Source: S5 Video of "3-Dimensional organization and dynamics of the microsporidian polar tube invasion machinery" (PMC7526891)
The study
The authors use electron microscopy of intact spores and high-speed light microscopy of living ones to study the polar tube, the invasion apparatus that microsporidia, intracellular parasites, keep coiled inside the spore. When a spore is triggered (germination), the tube is fired out; it is thought to carry infectious material into a host cell.

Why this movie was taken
It is the Encephalitozoon intestinalis example in a set filming germination in vitro in three human-infecting species. Spores grown in Vero cells and purified were mixed with germination buffer (salts, 5% hydrogen peroxide, pH 9.5) and imaged at 37 °C on a coated glass slide, with no host cells present. Single-panel, unlabelled phase-contrast (60x objective), greyscale; no fluorescent marker. Several spores share the field, and individual spores fire at unpredictable times. The clock is in seconds, starting at 0.000 s; the paper gives 14 to 50 frames per second for these recordings. Scale bar 10 µm. The file contains many repeated frames.

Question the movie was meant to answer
What happens at a spore and its polar tube during germination in this species, and on what timescale?

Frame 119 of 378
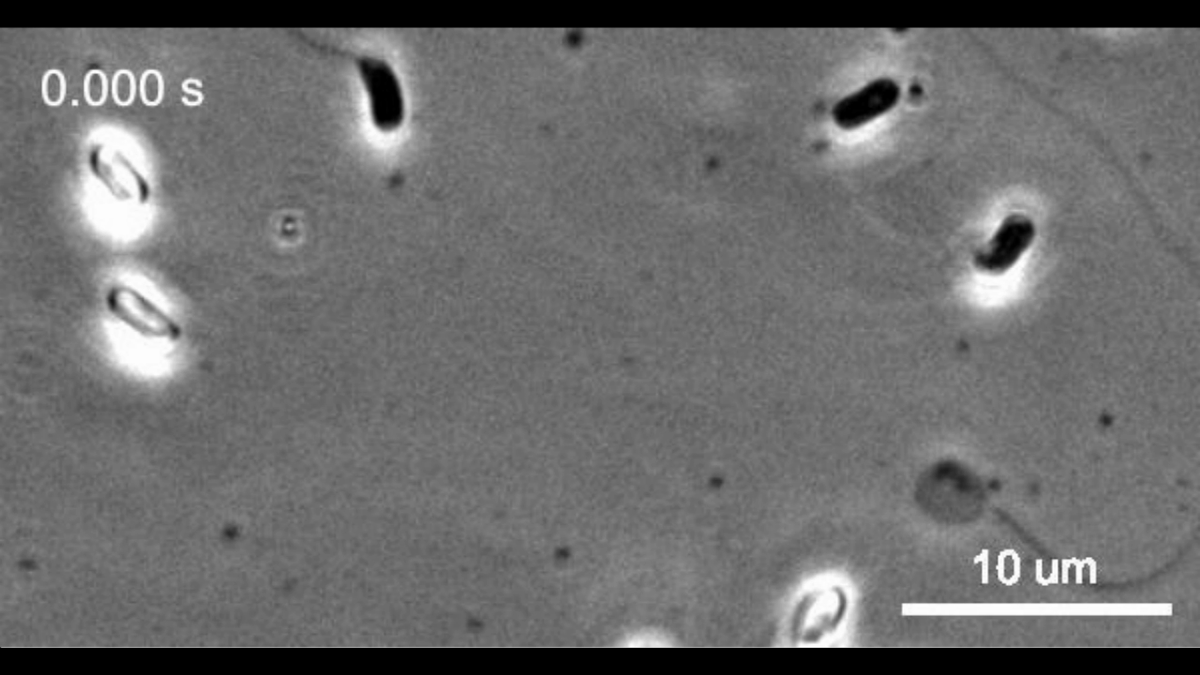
Each Encephalitozoon intestinalis spore is a walled, dormant parasite cell packed around its infection device, a polar tube that is anchored at the front end and coiled around the infectious cell contents, the sporoplasm. In the model drawn from other work, germination raises pressure inside the spore, the thin apical wall gives way, and the tube shoots out, probably by turning inside out, then carries sporoplasm into a host. With no host cells here, peroxide and alkaline buffer supply the trigger, so the movie can time tube firing, cargo passage and spore emptying.

At time zero the population is already mixed. The two neighbouring spores on the left, and others at the lower edge, are still strongly refractile, as expected of intact walls around dense, dehydrated contents, so they have probably not fired. Three spores are phase-dark, consistent with lost contents and entry of buffer; one still has a thin tube leaving its end. Two of the three are slightly bent, but none is flattened, so the walls have largely stood up to emptying.

The pale, round body about 2.5 µm across, joined to a long filament, is probably sporoplasm already delivered from a tube tip: it is rounded, as a membrane-bound cell without a rigid wall would be. A much fainter disc of similar size, barely above background beside one empty spore, may be an older sporoplasm that has faded. No spore is visibly firing yet.

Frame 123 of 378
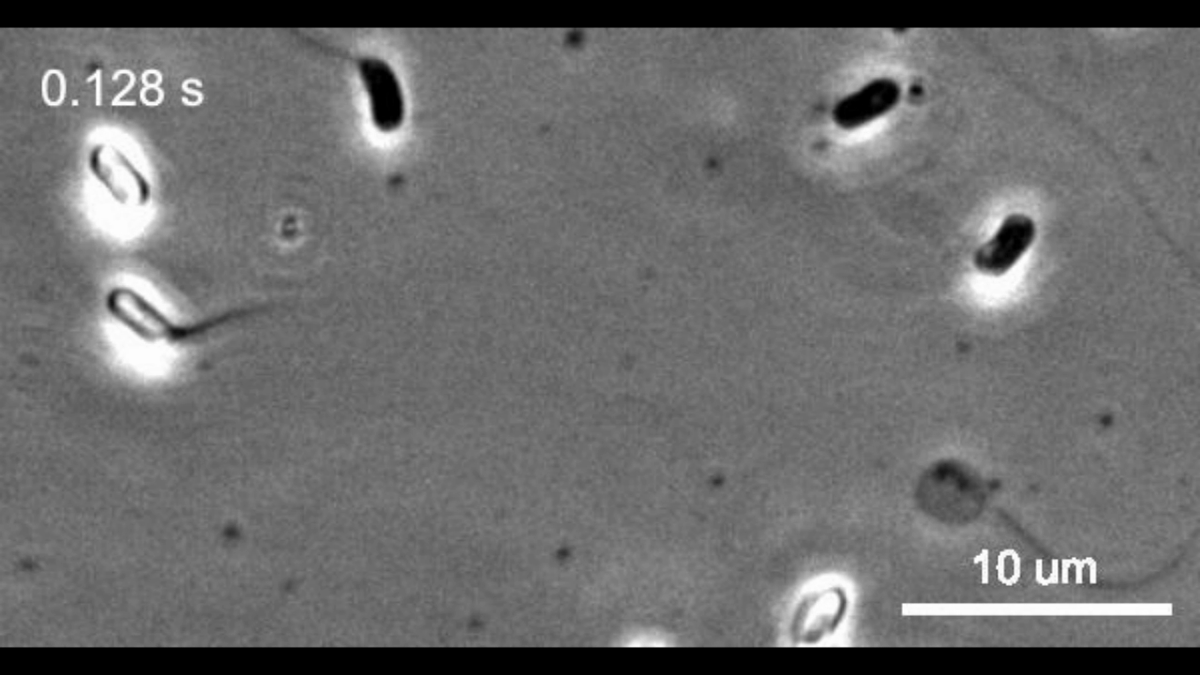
The lower of the two left-hand spores has germinated: its polar tube broke out of one end between 0.096 and 0.128 s. Over the preceding frames the spore showed no clear swelling or change in shape, so any pressure build-up is either invisible here or borne by the stiff wall. Once the end gives way, release is abrupt. At least 4 µm of tube, longer than the spore itself, appears within one 32 ms step, which means an average above roughly 120 µm/s. The far end fades, through motion or defocus, so this is a minimum.

The tube leaves at an angle to the spore's long axis, and the spore neither recoils nor shifts, probably because it sticks to the coated glass. The spore's interior has already dimmed by about a quarter after holding steady until 0.096 s, so its contents start to change as the tube emerges. It is still refractile, however, so most dense material is probably inside and the bulk of emptying lies ahead. That supports the earlier reading of bright spores as unfired. The neighbouring spore, under the same trigger, stays dormant.

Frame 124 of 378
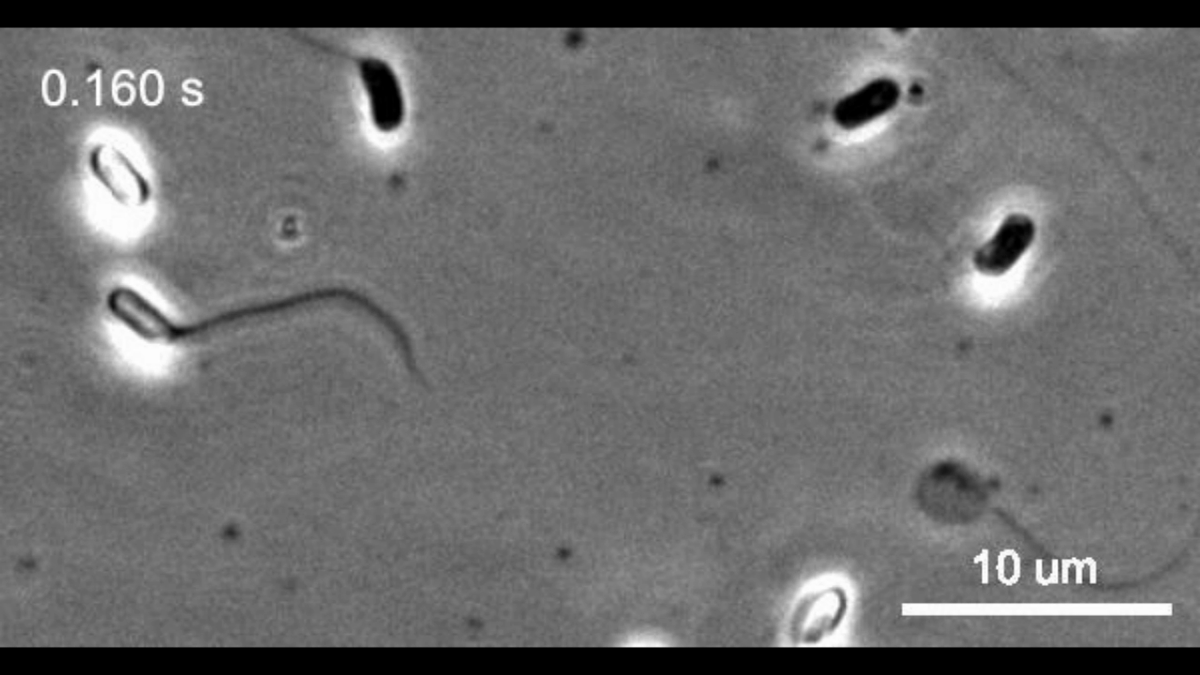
The germinating spore is still firing its polar tube, and at no slower a pace. Visible tube grows from about 4 to about 11 µm in 32 ms, roughly 200 µm/s and over three times the spore's length. This is approximate because the leading end fades at both times.

The stretch already outside holds almost the same path while new tube appears beyond it and curves round. That fits eversion, in which tube material travels up inside and is added at the tip, although a tube sliding along its own track is not excluded. The bend shows that the tube is flexible; its cause, perhaps drag, the glass or the tube's coiled packing, cannot be told.

The spore's interior goes on dimming, to a little over half its starting brightness, while its outline stays the same size. Its contents are probably becoming less dense as tube leaves and water enters, but it is far from the phase-dark emptied state. No distinct cargo is visible in the tube. The neighbouring spore remains refractile and unfired.

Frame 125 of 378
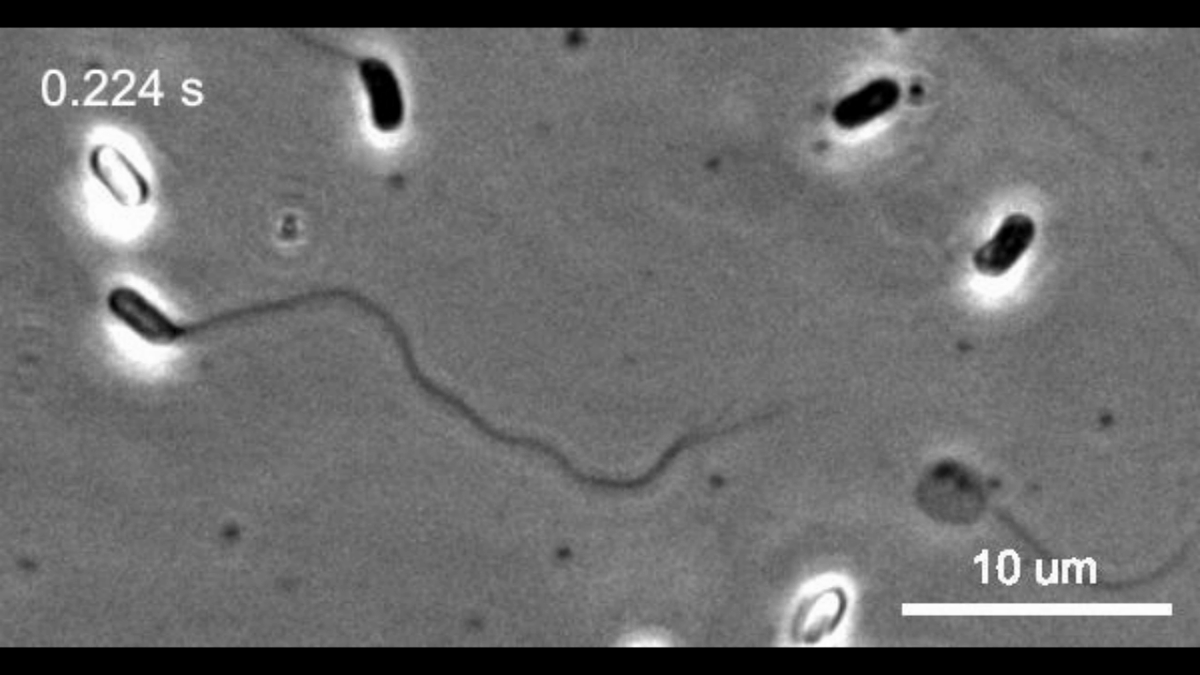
The spore is still firing its polar tube at full pace. The tube has grown from about 11 to about 26 µm in 64 ms, roughly 240 µm/s and now some nine times the spore's length, so there is no sign yet of the drive running down. The tip still fades out, so the figures are approximate.

The old stretch keeps its first bend in place while a new, wavy stretch lies beyond it. This strengthens the case for growth at the tip by eversion. That older stretch also looks paler, perhaps because less unfired tube or dense material is now travelling inside it, though a slight focus shift could do the same.

The spore interior has turned from bright to dark grey without the wall shrinking, so dense contents are probably being lost or diluted as water enters. Much of this change therefore happens during firing. It is not yet as dark as the emptied spores, and no cargo is visible in the tube. The neighbour remains dormant.

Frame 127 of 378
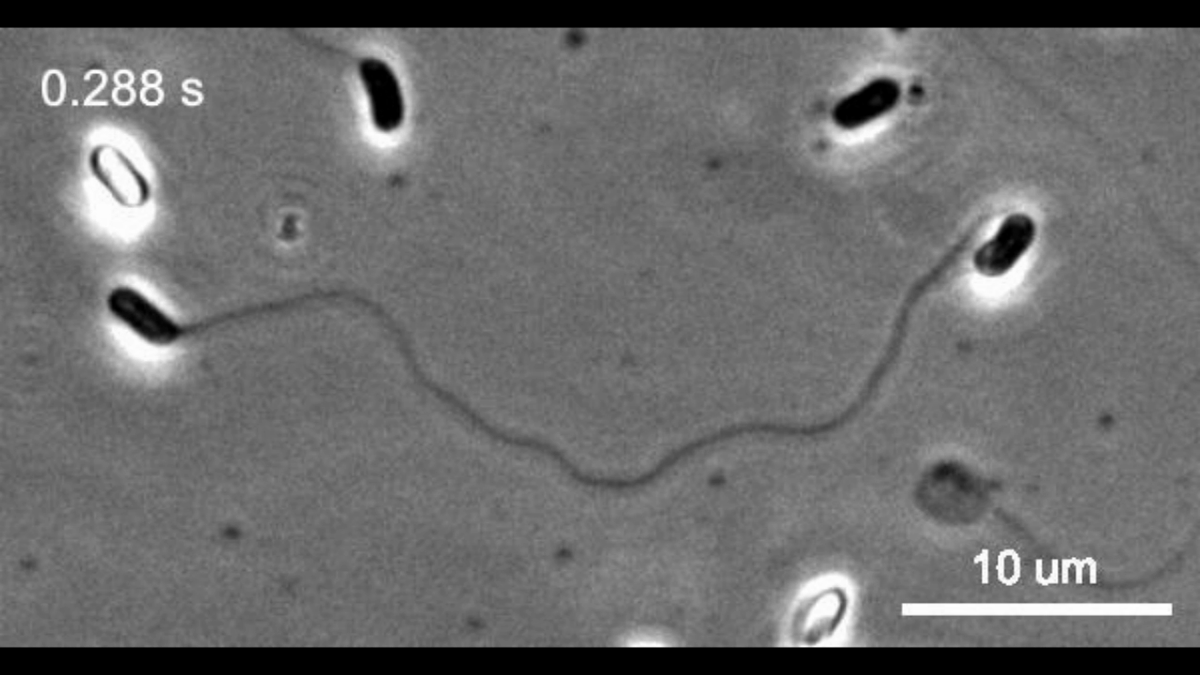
The spore has now put out about 37 µm of polar tube, roughly 12 times its own length, within 0.2 s of the first break, and visible extension has slowed sharply. The tube gained about 8 to 9 µm in the first 32 ms (near 260 µm/s), but only about 2 µm in the next. The drive may be running down as the coiled store is used up, or the tip may have met the empty spore it now reaches, or further growth may be hidden in that spore's halo.

The older tube keeps its curves while new length appears distally, again as eversion predicts.

The firing spore's interior has become almost as phase-dark as the emptied spores, its outline unchanged. Loss of dense contents and water entry therefore probably overlap with late firing rather than following it. The tube, fairly even along its older length at 0.224 s, is now roughly a third darker in its outer half than near the spore. Dense material, either sporoplasm or tube not yet everted, is therefore probably already moving outward, although no separate cargo is resolved and none has emerged at the tip. The neighbouring spore remains unfired.

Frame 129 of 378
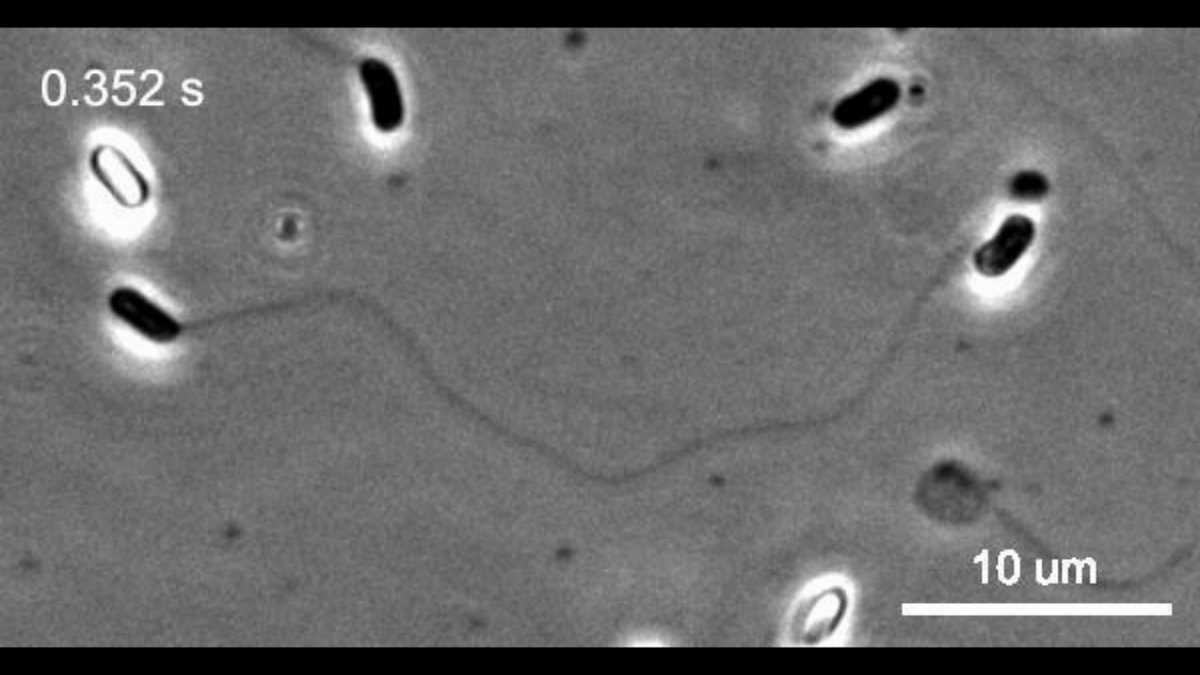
The germinating spore has now delivered its cargo: a dense, compact body about 1.7 by 1.2 µm, probably sporoplasm, appears just beyond the empty spore the tube had reached. At 0.320 s the tube was still dark, with no visible extension since 0.288 s. By 0.352 s the body is out and the tube has lost about half its contrast. Neighbouring spores and the older sporoplasm keep theirs, so the paling is probably drainage rather than defocus. In another microsporidian, cargo-filled tubes are wider than emptied ones (PMC10931468), so narrowing may add to it. The half nearest the spore was already the paler one, so cargo had probably gathered toward the far end before leaving, and this one step does not give its speed.

Delivery comes roughly 0.19 to 0.26 s after the first break and follows a pause in visible growth. Elongation, a static phase and then cargo emergence is the order reported for polar tubes (PMC10381864); late opening of the tip could explain the pause but is not seen. The drained tube's waves have smoothed, and its visible path is about 1 to 2% shorter, suggesting less internal pressure or filling. The firing spore's wall keeps its shape.

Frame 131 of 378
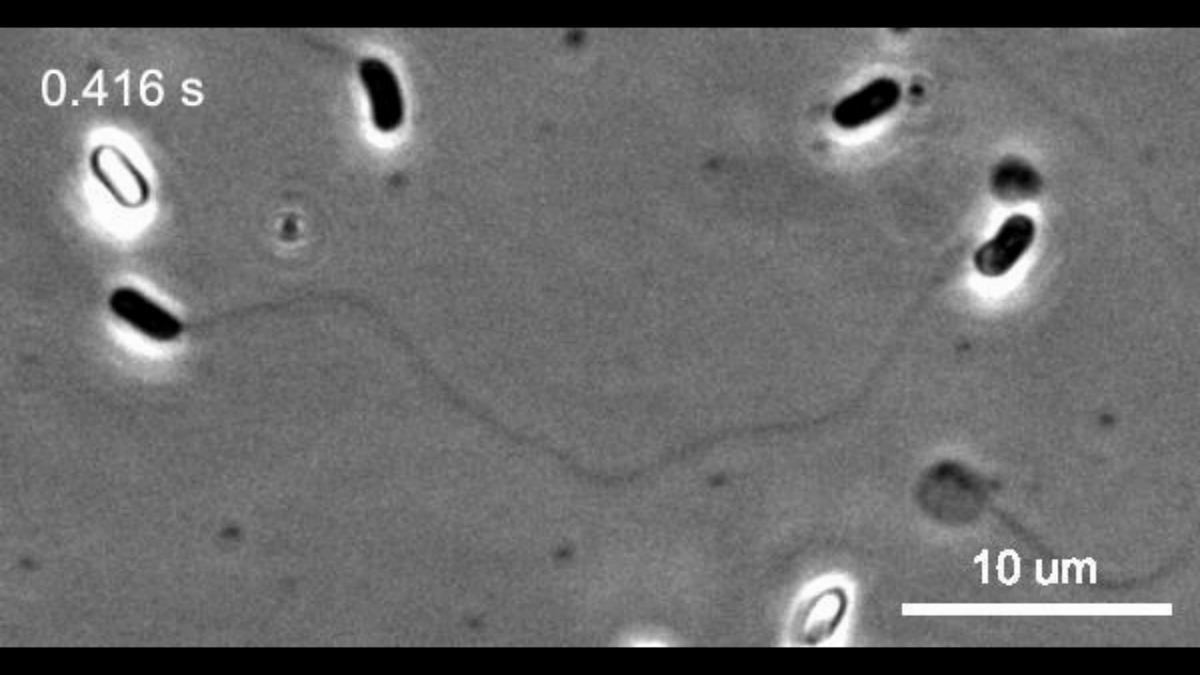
The delivered sporoplasm is now expanding and rounding up outside the tube. In 64 ms it goes from a compact, flattened body about 1.7 by 1.2 µm to a rounder one about 2.0 by 1.6 µm, with a greyer, softer margin. Its projected area rises by roughly half, most of it in the first 32 ms, while its centre shifts only about half a micrometre. A membrane-bound cell squeezed through a narrow tube would be expected to relax this way once free, and the loss of density suggests that it is also taking up water. Late cargo still arriving from the tube could add volume, and slight defocus could soften the margin.

The change moves it toward the larger, paler body at the other filament's end, supporting that body's identification as older sporoplasm.

The tube, still attached to its spore, gains no visible length. It fades a little further and its first bend relaxes, consistent with residual drainage. The emptied spore keeps its rod shape, and its neighbour remains unfired.

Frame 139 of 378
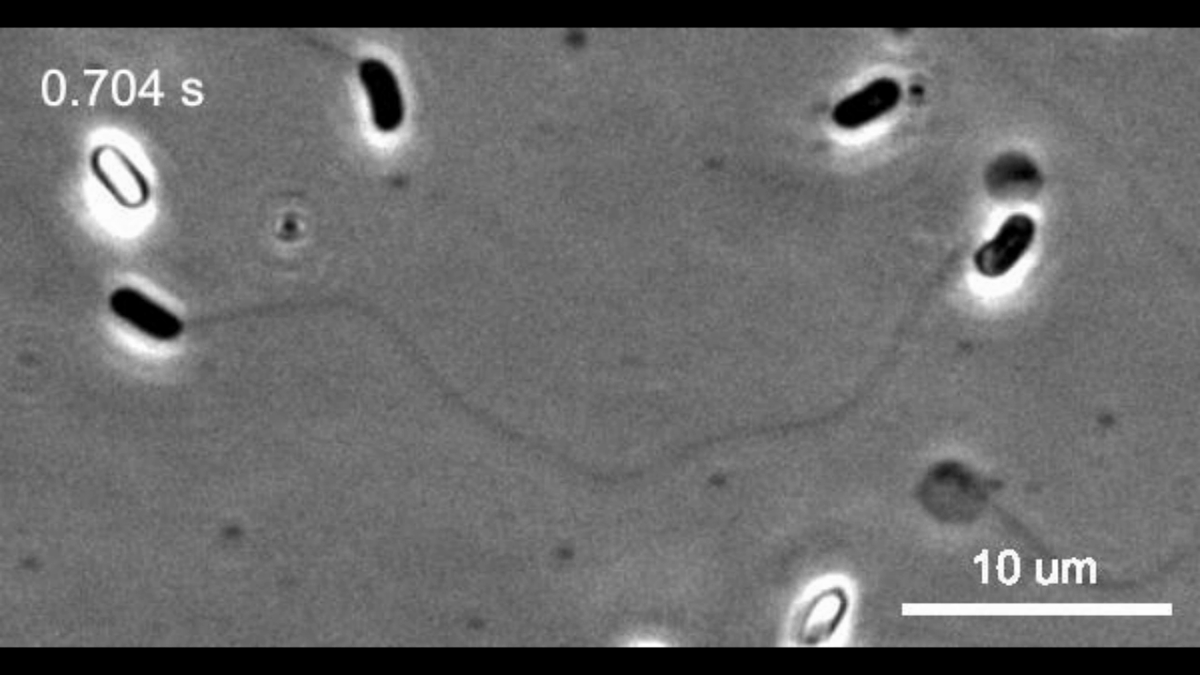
The sporoplasm is still swelling and losing density, but much more slowly. It widens from about 2.0 to 2.2 µm over 0.29 s with little change in height, so its projected area rises by only about a fifth, against roughly half in the preceding 64 ms. Its total contrast stays within about a tenth of its earlier value while it pales, so the contents are probably being diluted rather than lost. A fast elastic rounding after exit from the narrow tube, followed by slower water uptake, would give this pattern. Its margin stays smooth and it does not disperse, as expected of a membrane-bound cell. The side facing the empty spore pales most, leaving a denser cap opposite. That may be uneven contents, although the spore's halo also brightens the near side.

The drained tube stays attached and gains no length; its curves ease only slightly further, with at most a very small shortening, as though the wall is settling after the cargo has passed. The emptied spore keeps its shape, and its neighbour, under the same trigger, remains refractile and unfired. Active delivery therefore appears to be over, leaving passive adjustment of the cargo.

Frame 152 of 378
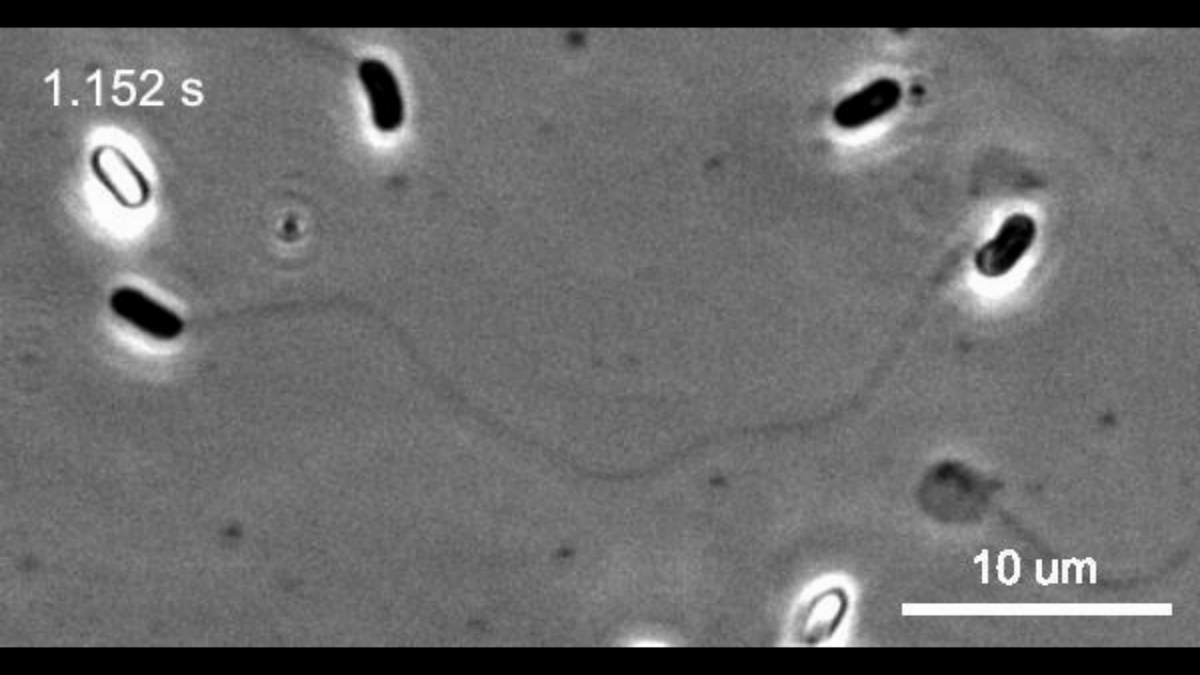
The newly delivered sporoplasm abruptly loses density, so the slow swelling I described was not its final phase. Between 0.736 and 0.768 s the body pales, its dense cap moves sideways to the margin, and by 0.800 s a small point sticks out beyond the former outline. Its total contrast falls by about a quarter within 0.1 s and by more than a third by 1.152 s, while its outline widens from about 2.2 to 2.8 µm. Swelling alone should spread the contents rather than remove them. The sporoplasm has therefore probably ruptured or become very leaky, perhaps from osmotic or peroxide damage with no host cell to receive it. The rest of the field, including the older sporoplasm, holds steady focus and contrast; tilt or drift of this one body is the remaining alternative.

The dense patch left at one edge may be a nucleus or other compact material that cannot leak away, pushed toward the break. The very faint disc beside the empty spore was there before this spore fired, so it is not material escaping now.

The older sporoplasm shows that such fading is not inevitable. The drained tube stays attached and the neighbouring spore remains unfired.

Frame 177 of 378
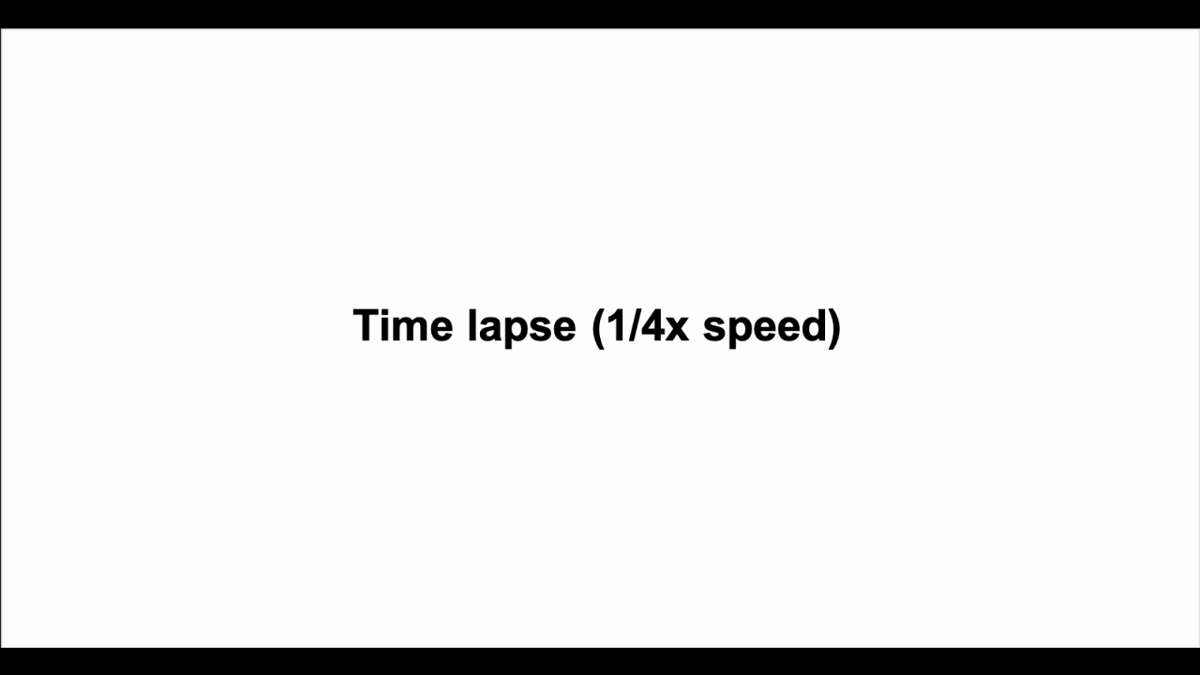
The parasites cannot be followed here: the recording gives way to a title card announcing quarter-speed playback, so nothing new can be said about the sporoplasm, the tube or the neighbouring spore after 1.152 s. In particular, where the faded sporoplasm's membrane failed, if it did, stays open.

The germination seen so far has a clear order. The tube extends for roughly 0.16 to 0.2 s, visible growth stops briefly, cargo appears beyond it by 0.352 s, and the sporoplasm then rounds, swells and finally fades over the next half second or so, while the emptied wall keeps its shape. This order fits a spore that spends its stored drive in one burst, leaving the cargo to adjust passively.

If the slowed section replays this same event, it would be no independent repeat. It would also add no time resolution: the 32 ms between recorded images would still limit what can be said about the first break and the passage of cargo.

